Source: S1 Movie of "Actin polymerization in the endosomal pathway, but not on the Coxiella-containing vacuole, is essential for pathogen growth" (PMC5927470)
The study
Coxiella burnetii, the Q fever bacterium, grows inside host cells in a large, acidic, lysosome-like vacuole (the CCV). The authors ask where the filamentous actin seen at this vacuole comes from and what it does, using cultured cells, inhibitors, knockdowns and knockouts.

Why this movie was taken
Fixed cells cannot show how vesicles, actin and vacuole behave over time, so a live Vero cell (African green monkey kidney) was filmed 3 days after infection, when the vacuole is growing quickly. No drug is stated for this movie. Three panels show the same field: left, LAMP1-GFP (green; lysosome/late endocytic membranes); middle, actin-RFP (red); right, merge. Bacteria are not labelled. Spinning disk confocal, 37°C, one frame every 2 s; 70 frames, so about 2 min 20 s if all frames were kept. No clock or scale bar is visible in the frames supplied. The file was identified from its caption and file order.

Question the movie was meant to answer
How do LAMP1-positive vesicles behave near the vacuole membrane over time, and how does their behaviour relate to the position of actin?

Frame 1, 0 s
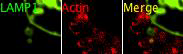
Coxiella lives here inside a vacuole that it keeps acidic and lysosome-like, and the vacuole can grow only if the host keeps delivering membrane. LAMP1, a transmembrane protein of late endosomes and lysosomes, marks both the supply and the destination. Its curved line is the vacuole's limiting membrane, bordering a dark lumen that lacks actin signal. The much brighter LAMP1 masses deeper inside are probably internal or folded membrane, or crowded lysosomal compartments; unlabelled bacteria may lie among them.

Two LAMP1 vesicles sit in the cytoplasm just outside the membrane. The nearer, larger one is brightest at the pole facing the vacuole and only slightly dimmer in its middle, so it is probably an endolysosome cut near its edge or just out of focus; the smaller one lies farther out. Both are still separate from the vacuole.

Actin forms discrete patches in the cytoplasm rather than a continuous coat on this stretch of membrane. A dense cluster lies beside the bend in the vacuole, a small patch lies between the larger vesicle and the membrane, and the smaller vesicle overlaps some actin signal. In other cells, branched actin can push vesicles, hold them near a target or aid fusion, but it can also act as a barrier. The movie can show whether the vesicles dock, fuse or leave, and where actin is when they do; one frame cannot tell.

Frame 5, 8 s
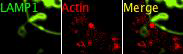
The larger LAMP1 vesicle is now tethered to the vacuole. A fine LAMP1-positive strand appears by 4 s, running from the vesicle to the bend in the vacuole, and persists to 8 s. By then the vesicle tapers toward it and the bend has sharpened into a corner, suggesting tension on both membranes. The strand could be a narrow tubule between two still-distinct compartments, formed during attachment or left as membrane is pulled away; no fusion is visible. The smaller vesicle seems to move away.

A compact actin focus appears beside the corner and strand between 6 and 8 s, after the tether. It could be local branched-actin assembly pulling or stabilising the junction, or a patch entering the focal plane. Overall actin brightness fluctuates too much to read the surrounding fading as disassembly.

Inside the lumen, a bright LAMP1 body swings, bends and touches the membrane. This supports mobile internal membrane for this body, rather than a cytoplasmic lysosome.

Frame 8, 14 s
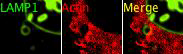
The larger vesicle is drawn in and held beside the vacuole without fusing. Most of its approach occurs by 10 s; it then rounds up, keeping a complete LAMP1 ring with a gap to the vacuole, while the long strand is no longer clear and the corner relaxes. This fits a shortened or released tether, with tension falling, though the strand may only have left focus.

The actin focus stays between vesicle and vacuole, broadening and dimming by 12 s. At 14 s actin signal rises throughout the cytoplasm in one frame, which looks more like a change in signal scaling or focus than polymerisation. It does show both lumens excluding actin, and strong signal along the vesicle's vacuole-facing side, so actin could be holding the vesicle or obstructing fusion.

The luminal LAMP1 body becomes two pieces by 10 s, one still against the corner, through fission or a link out of plane. The smaller vesicle comes back toward the larger one, so its earlier retreat was probably wandering.

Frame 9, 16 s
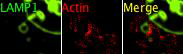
The larger vesicle stays beside the vacuole as a separate compartment: its LAMP1 ring is closed around a dark lumen, so its membrane has not merged with the vacuole's. It shifts slightly and its outline turns a little angular on the side facing the corner, while the corner looks sharper again. Renewed tension through a tether too fine to resolve could explain this, but no clear strand is visible.

The cytoplasm-wide actin signal collapses within this single 2 s step, supporting the earlier reading that its rise was a signal change rather than polymerisation. What still stands out is a compact actin patch along the vesicle's vacuole-facing side, so this local association is more credible than the broad signal. The patch could brace or push the vesicle, or keep the membranes apart.

The smaller vesicle moves markedly closer to the larger one, near that patch. Inside the vacuole, the two LAMP1 pieces again look nearly continuous, favouring an out-of-plane link over fission.

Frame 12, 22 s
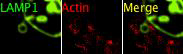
The larger vesicle remains held near the vacuole without fusing: it keeps a closed LAMP1 ring and a dark lumen. By 20 to 22 s a faint LAMP1 bridge again runs from its tapered end to the corner, so the tether probably persisted and had only been too thin or out of focus to see.

Actin stays in the gap between vesicle and vacuole, diffuse at 18 s and more compact by 20 s, while another actin cluster lies beyond the vesicle's cytoplasmic side. Actin on both sides could confine the vesicle, but their flicker does not show pushing.

The smaller vesicle leaves the larger one by 18 s without merging. A spot like it lies well out in the cytoplasm at 18 s and farther out at 20 s, so it probably travelled away at several of its own diameters in 2 s, fast enough for motor-driven transport. Its approach was not docking.

Inside the vacuole, the free LAMP1 body separates from the corner piece by 20 s and turns roughly a quarter-turn by 22 s. Such tumbling suggests a fluid lumen and two separate bodies, though a fine link could remain.

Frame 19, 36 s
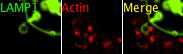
The larger vesicle stays tethered close to the vacuole, but it is not yet docked. The LAMP1 link to the corner comes and goes: it is clear at 24 s and 28 s, undetectable at 34 s, when a dark gap separates vesicle and wall, and back at 36 s as the vesicle is drawn toward the corner. Its ring stays closed around a dark lumen. A thin tether moving in and out of focus, or one that breaks and reforms, would look like this.

Actin becomes more organised around it. The gap patch strengthens and extends by 26 to 28 s into a short chain along the vacuole's cytoplasmic side, and an arc is clear on the vesicle's outer side by 32 s. By 36 s separate foci surround the vesicle, a discontinuous cage rather than a coat. The gap patch is still bright at 34 s, when no link is visible, so actin could help keep the vesicle near; pushing is not shown, and patches moving into focus could contribute.

Inside the vacuole, the free LAMP1 body changes from elongated to round with a dimmer centre, as a tumbling, membrane-bounded rod would when seen end-on. The corner piece pivots about its attachment and meets or overlaps this body at 36 s, so their contact looks repeated and reversible. A small LAMP1 bead also appears on the limiting membrane, perhaps a docked vesicle or a membrane fold.

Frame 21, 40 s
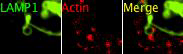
The larger vesicle and the vacuole come into apparent contact, the closest so far. By 40 s the vacuole's corner has been drawn out to meet the vesicle, which swings beneath it, and their LAMP1 signals join without a visible gap. A shortening tether would produce this, pulling on both membranes. The vesicle keeps its size and a ring around its dark lumen, so it has not collapsed into the vacuole; tight docking or a neck too narrow to resolve are both possible.

Actin foci flank the vesicle. The gap patch now lies on its side and dims, while a stronger focus spreads at 38 s, then compacts against the end opposite the contact. That position could suit pushing, but the vesicle moved mainly sideways, not away from this focus, so bracing fits better.

Inside the vacuole, the free LAMP1 body detaches from the corner piece by 38 s and probably drifts to the large internal mass, supporting transient contact. The corner piece pivots into line with the vesicle. The membrane bead flattens, perhaps a fold smoothing under tension.

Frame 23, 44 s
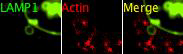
The vesicle stays in contact with the vacuole without being delivered. At 42 to 44 s it is again a round LAMP1 ring with a dark lumen, and the pole of the ring still meets the vacuole's wall with no resolved dark gap. The vacuole's corner relaxes into a smooth curve over the same 4 s, so tension across the junction has probably fallen while the attachment holds. This fits docking at a small contact area; a brief narrow pore cannot be excluded.

Actin rearranges around the vesicle. The strong focus abutting its outer end stretches out at 42 s, and by 44 s its brightest part lies farther away, with a faint strand running back toward the vacuole. The patch in the gap fades too, while another focus strengthens where vesicle and vacuole meet on the outer side. The vesicle stays attached while the actin touching it is weak, which argues against bracing by that focus alone.

Inside the vacuole, the corner piece looks two-lobed at 42 s, then lies flat along the membrane opposite the vesicle, so it probably remains anchored there.

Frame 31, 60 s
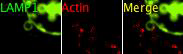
The larger vesicle remains docked at the vacuole's corner throughout this interval. Vesicle and corner shift together, and the vesicle stands out from the wall by about its full diameter all along, so it is not being absorbed or pulled in. Its LAMP1 ring runs into the wall without a resolvable gap, and its dark lumen persists at full size at 60 s. This is tight docking, perhaps hemifusion or a tiny pore, not collapse into the vacuole.

Actin gathers around the vesicle: by 50 to 52 s patches lie on its outer, cytoplasmic and vacuole-facing sides. They then dim, leaving a compact outer focus and a faint side patch. Clearing a barrier before fusion is possible, but actin signal falls across the cytoplasm at 60 s, so part of this loss is not local.

Inside the vacuole, the corner piece pivots until 54 s, when further LAMP1 bodies appear along the membrane on both sides. By 60 s it is no longer distinct, and the membrane carries flattened streaks. It may have split, moved along the membrane or left focus, so its anchorage at the corner was not lasting.

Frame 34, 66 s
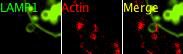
The larger vesicle stays docked while the shape of the junction flickers. At 62 s the corner rounds off and the contact narrows, but LAMP1 signal still runs from ring to wall; by 64 s the corner is sharp again, and at 66 s the vesicle sits against it with its ring and dark lumen intact. A small, persistent attachment under varying tension explains this better than release and renewed docking, although a gap finer than the resolution cannot be excluded.

Actin occupies the wedge between vesicle and vacuole as a slender streak throughout, with a second patch on the vesicle's cytoplasmic side. Its return weakens the idea that actin was being cleared before fusion, although actin brightens generally after a dip at 60 s. The outer focus enlarges but sits farther from the vesicle, making direct pushing from there unlikely; the nearer patches could hold the vesicle beside the vacuole or limit how far the contact spreads.

Inside the vacuole, the LAMP1 streaks vanish by 62 s, leaving a thin membrane, so they were probably mobile bodies lying against it. One rounded body settles opposite the vesicle by 66 s.

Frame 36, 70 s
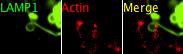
The larger vesicle stays docked at the vacuole without fusing. At 70 s its LAMP1 ring meets the corner with no clear gap, but the ring is full-sized and its lumen dark. Contact with little movement over 4 s is consistent with a short tether.

Actin remains between vesicle and vacuole: the wedge streak compacts into a focus near the corner by 68 s, and the patch below stretches toward it, forming a short column along the vesicle's vacuole-facing side by 70 s. The outer focus gains a tail but still does not touch the vesicle. This favours local holding or spacing over pushing from outside.

Inside the vacuole, a LAMP1 body slides along the membrane to the one opposite the vesicle, and by 70 s they form one oval. They may have fused, but earlier reversible contacts make overlap equally likely. A faint LAMP1 haze bridges the oval and the corner, perhaps an attachment or out-of-focus membrane. The large mass drifts away, its hollow lobe moving with it, while the nearby limiting membrane barely shifts, so this mass is probably not anchored here.

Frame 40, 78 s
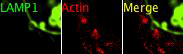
The vesicle and vacuole now form a broad contact. From 74 s a bright LAMP1 plate lies across the junction, about as long as the vesicle is wide and roughly twice as bright as the wall beside it or the vesicle's free side. Two membranes pressed together would look like this. The plate appears as a luminal LAMP1 body lifts off the corner, so membrane left by that body could contribute.

The vesicle's free side still rings a dark lumen at 72 to 74 s, then dims and narrows, and by 78 s the vesicle stands out from the wall little more than half as far as at 72 s. The corner also relaxes into a smooth outward curve. A small contact spreading into a wide one would pull the vesicle in and flatten it, though a focus shift could add to the effect. Fusion may be starting, but the plate still separates the two lumens.

Actin disperses beside the vesicle at 72 s, then regathers into a stronger focus at the edge of the contact by 78 s as the outer focus moves closer. Actin is therefore present as the contact broadens and could press or stabilise it, but cause is not shown.

Inside the vacuole, the LAMP1 oval dims and probably leaves focus, while a round body appears against the membrane by 78 s, perhaps the same one returning.

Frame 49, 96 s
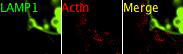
The vesicle becomes pressed into the vacuole's edge across a lasting, broad contact. Its outline is fuller at 80 s, so part of its shrinkage at 78 s was focus or tilt, but from 82 to 92 s the part facing the cytoplasm sinks to under half its original height. The bright LAMP1 plate at the junction persists and, from about 86 to 88 s, bows into the vacuole. Apposed membranes would do this if pressure in the vesicle exceeded that in the vacuole, or if the vesicle were pushed inward. By 94 to 96 s its cytoplasmic side is drawn into an angular pouch, suggesting tension. Hemifusion or a small pore is possible, but no opening is visible.

Actin compacts into a strong focus at the edge of the contact by 84 s and stays through 90 s while the vesicle settles inward, so it could press or brace the junction. It then splits at 92 s and is diffuse by 96 s, fading far more than the cytoplasm around it. The contact outlasts it, so this focus is probably not needed to maintain an established contact; whether it helped to form one is open.

Inside the vacuole, the round LAMP1 body lies against the plate at 80 s, then blurs away without a resolved merger. Flattened LAMP1 beads shift along the membrane, indicating mobile attached material.

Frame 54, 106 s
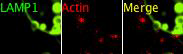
The larger vesicle sinks further into the vacuole's edge. At 98 to 100 s a dim, angular pouch still projects into the cytoplasm; by 104 s the projection is about a third of the vesicle's original height, while the bright plate curves into the vacuole as an arc. By 106 s this arc and the dim outer side enclose a still-dark interior. The vesicle is therefore becoming part of the vacuole's outline, by broad docking, hemifusion or slow fusion through an unresolved pore; alternatively, the bright arc could include luminal membrane lying against the wall.

Actin largely leaves this contact: the patches below it break up by 100 s. Cytoplasmic actin signal is only about half its level at one minute, so weak patches may be missed. The outer focus brightens again at 98 s, but the vesicle moves away from it and the gap widens, so it is not pushing by contact. Continued attachment with little nearby actin favours membrane contact as the hold. A separate actin patch lies from 98 s against the cytoplasmic face of the wall farther along.

Inside, a round LAMP1 body separates from the large mass by 100 s, and the mass meets the limiting membrane near that actin patch by 106 s. Another body settles opposite the vesicle. A further LAMP1 structure appears in the cytoplasm.

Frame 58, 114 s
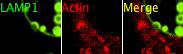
The larger vesicle stays nested in the vacuole's edge, its luminal side a bright arc around a darker interior. A small, dim LAMP1 tag hangs from its cytoplasmic side from 108 to 112 s, where the angular pouch had been, so it is probably the remnant of the vesicle's outer side drawn into a tail; a tiny attached vesicle is also possible. A faint actin spot overlaps it at 110 to 112 s and could be gripping it, but draws nothing away. At 114 s only a low bump faces the cytoplasm. No opening between the lumens is resolved.

Other actin foci loosen and regather. At 114 s actin signal jumps throughout the cytoplasm in one step, as at 14 s, so it is probably not polymerisation. It again outlines a lumen that excludes actin.

The vacuole's wall beside the vesicle shifts toward the cytoplasm by about a quarter of a vesicle diameter, so the vesicle sinks in partly because the wall moves past it. Local growth, movement of the whole vacuole, or a pliable wall could explain this.

Inside the vacuole, the large LAMP1 mass resolves into separate round bodies, some hollow, with a clear gap by 114 s. It was therefore a cluster rather than one folded membrane. A small round body shuttles from beside the vesicle to this cluster and back, while another LAMP1 body appears farther along the wall by 110 s.

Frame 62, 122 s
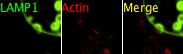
The larger vesicle is still embedded in the vacuole's edge at 122 s, but it has just changed shape, and fusion is unproven. Its LAMP1 ring surrounds a dark lumen through 120 s, with a bright luminal arc and a dim cytoplasmic side that projects only about a third of the vesicle's original height. By 122 s the centre has partly filled in and the limiting membrane tapers smoothly into it. Flattening as membranes merge could do this, but so could a tilt or focus shift in a single frame.

Actin signal falls back by 116 s, confirming that the 114 s jump was not polymerisation. A patch strengthens at the vesicle's cytoplasmic face at 120 s and is much weaker by 122 s, just as the shape changes. It could have squeezed the junction, but one coincidence within flickering signal shows no cause.

Inside the vacuole, the small LAMP1 body touches the vesicle at 116 s and vanishes by 118 s. A faint luminal speck suggests it left focus rather than merged. The lowest body in the cluster lifts off the limiting membrane and touches its neighbour, so that membrane contact was also reversible.

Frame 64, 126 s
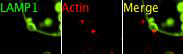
The vesicle is still a distinct compartment in the vacuole's edge: by 124 s a dark lumen is visible again, and it stays so at 126 s. The filled centre at 122 s was therefore probably a tilt or focus shift. The dark interior is smaller than at 120 s, though, and the vesicle is now lens-shaped, continuous with the limiting membrane on both sides at this resolution. Vesicle and wall shift together, so its projection into the cytoplasm stays at about a quarter of its original height.

Actin regathers as a compact focus on the vesicle's cytoplasmic face at 124 s and by 126 s is the brightest actin in the field, overlapping the dim outer side, while a second focus sharpens farther along the vacuole, just outside it. Because surrounding actin signal is low and steady, this is a local gain. The projection does not change as the focus brightens, so neither squeezing nor pulling is shown; gripping or bracing is equally possible.

Inside the vacuole, a round LAMP1 body lies free in mid-lumen by 124 s, probably the lowest member of the cluster drifting off. The small body beside the vesicle now abuts its ring, without resolved merger.

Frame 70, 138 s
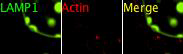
The last of the vesicle's cytoplasmic bulge disappears and the vacuole's outer contour becomes smooth. The bulge halves by 128 s and is gone by 130 s, within 4 s of the brightest actin at that face. What remains is a lens on the luminal side of the contour: it holds a small dark centre at 132 s, then thins, and by 138 s is only about half as deep as the embedded vesicle had been, without clear widening. Since the bulge does not return over 8 s, the vesicle appears to be absorbed into the wall. Slow fusion through a narrow pore would explain this, but a bright LAMP1 arc still lies on the luminal side and no passage is resolved, so flattening, turning out of plane or being enclosed by the wall remain possible.

Actin slides off the cytoplasmic face by 128 s, occupies the notch between vesicle and small LAMP1 body from 130 to 134 s, and is nearly gone by 136 s. At 138 s a new focus, the clearest in a dim field, lies just beneath the lens. Actin could have pressed the bulge flat at 126 to 130 s, but timing alone does not show it. The cytoplasm-wide flash at 134 s again reverses within 2 s.

The small body separates along the membrane, so its contact was not merger. A mid-luminal body drifts freely, while LAMP1 thickens into a bead farther along the limiting membrane.

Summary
The *Coxiella* vacuole has a LAMP1-positive wall, and LAMP1 vesicles are a likely membrane supply for its growth. One such vesicle starts separate in the cytoplasm (0 s). A thin LAMP1 strand links it to a pointed corner of the wall from 4 to 8 s, and the vesicle is drawn in, probably by a tether that is intermittently visible until 36 s. From 38 to 40 s it touches the wall and stays attached, keeping its full size, ring and dark lumen until 72 s. At 74 s the small contact becomes a broad, bright LAMP1 plate. The vesicle then sinks into the wall: its cytoplasmic bulge falls to under half by 88 to 92 s, about a quarter by 114 to 126 s, and is gone by 130 s, leaving a thinning lens at 138 s. It appears to be absorbed, but an open passage is never resolved. A smaller vesicle came close at 16 s and left.

Actin forms changing patches, not a continuous coat. They recur between vesicle and vacuole or on the vesicle's cytoplasmic face. Inside the vacuole, LAMP1 bodies tumble, cluster and separate, implying a fluid lumen.

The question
The movie answers much of it. One LAMP1 vesicle tethers (4 to 36 s), docks stably (38 to 72 s), spreads its contact (74 s) and is taken into the wall (74 to 130 s); the other only passes by. Actin lies in the gap during most of the tethering, at the edge of the contact while it broadens (74 to 90 s), and on the cytoplasmic face just before the last bulge disappears (124 to 126 s). Attachment also persists when nearby actin is weak (44, 60 and 100 to 118 s). Actin could hold the vesicle or help press it in, but this movie shows only timing. In the companion latrunculin movie, the patches around the vacuole largely disperse within minutes, and its caption reports that vesicles are then released, which supports a holding role. One plane, one persistent vesicle, three cytoplasm-wide actin flashes and a fall in cytoplasmic actin signal to about a tenth by the end limit the conclusion.

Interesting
1. *Slow absorption.* Taking in the vesicle lasts about 56 s from plate to smooth contour. In mouse visceral endoderm, late endosomes fuse with lysosomes slowly, shrinking over 90 to 250 s through a narrow pore (PMC11498936); in HeLa cells, pores between late endocytic organelles are only about 10 to 50 nm (PMC8186482), too small to see here. Confidence: high for loss of the bulge, moderate for fusion. Test by preloading lysosomes with fluorescent dextran, following content transfer in fast 3D and perturbing HOPS, SNAREs or actin.

2. *Bright contact plate.* The junction becomes about twice as bright as the wall at 74 s and stays so, while the vesicle's free side does not brighten. This fits two apposed membranes better than LAMP1 flowing into the whole vesicle, though luminal membrane left on the wall could contribute. Confidence: high for the plate, moderate for two membranes. Test with correlative electron microscopy or a membrane dye.

3. *Mobile luminal bodies.* Some are hollow and touch the wall reversibly. They could be internal vesicles, LAMP1 membrane around bacteria or debris, or released contact membrane. Yeast vacuole fusion releases such a fragment into the lumen (PMC6299085), but this was not seen between mammalian late endocytic organelles (PMC8186482), and no release is seen here. Confidence: high for motion, low for origin. Test with labelled bacteria, longer 3D imaging and correlative electron microscopy.

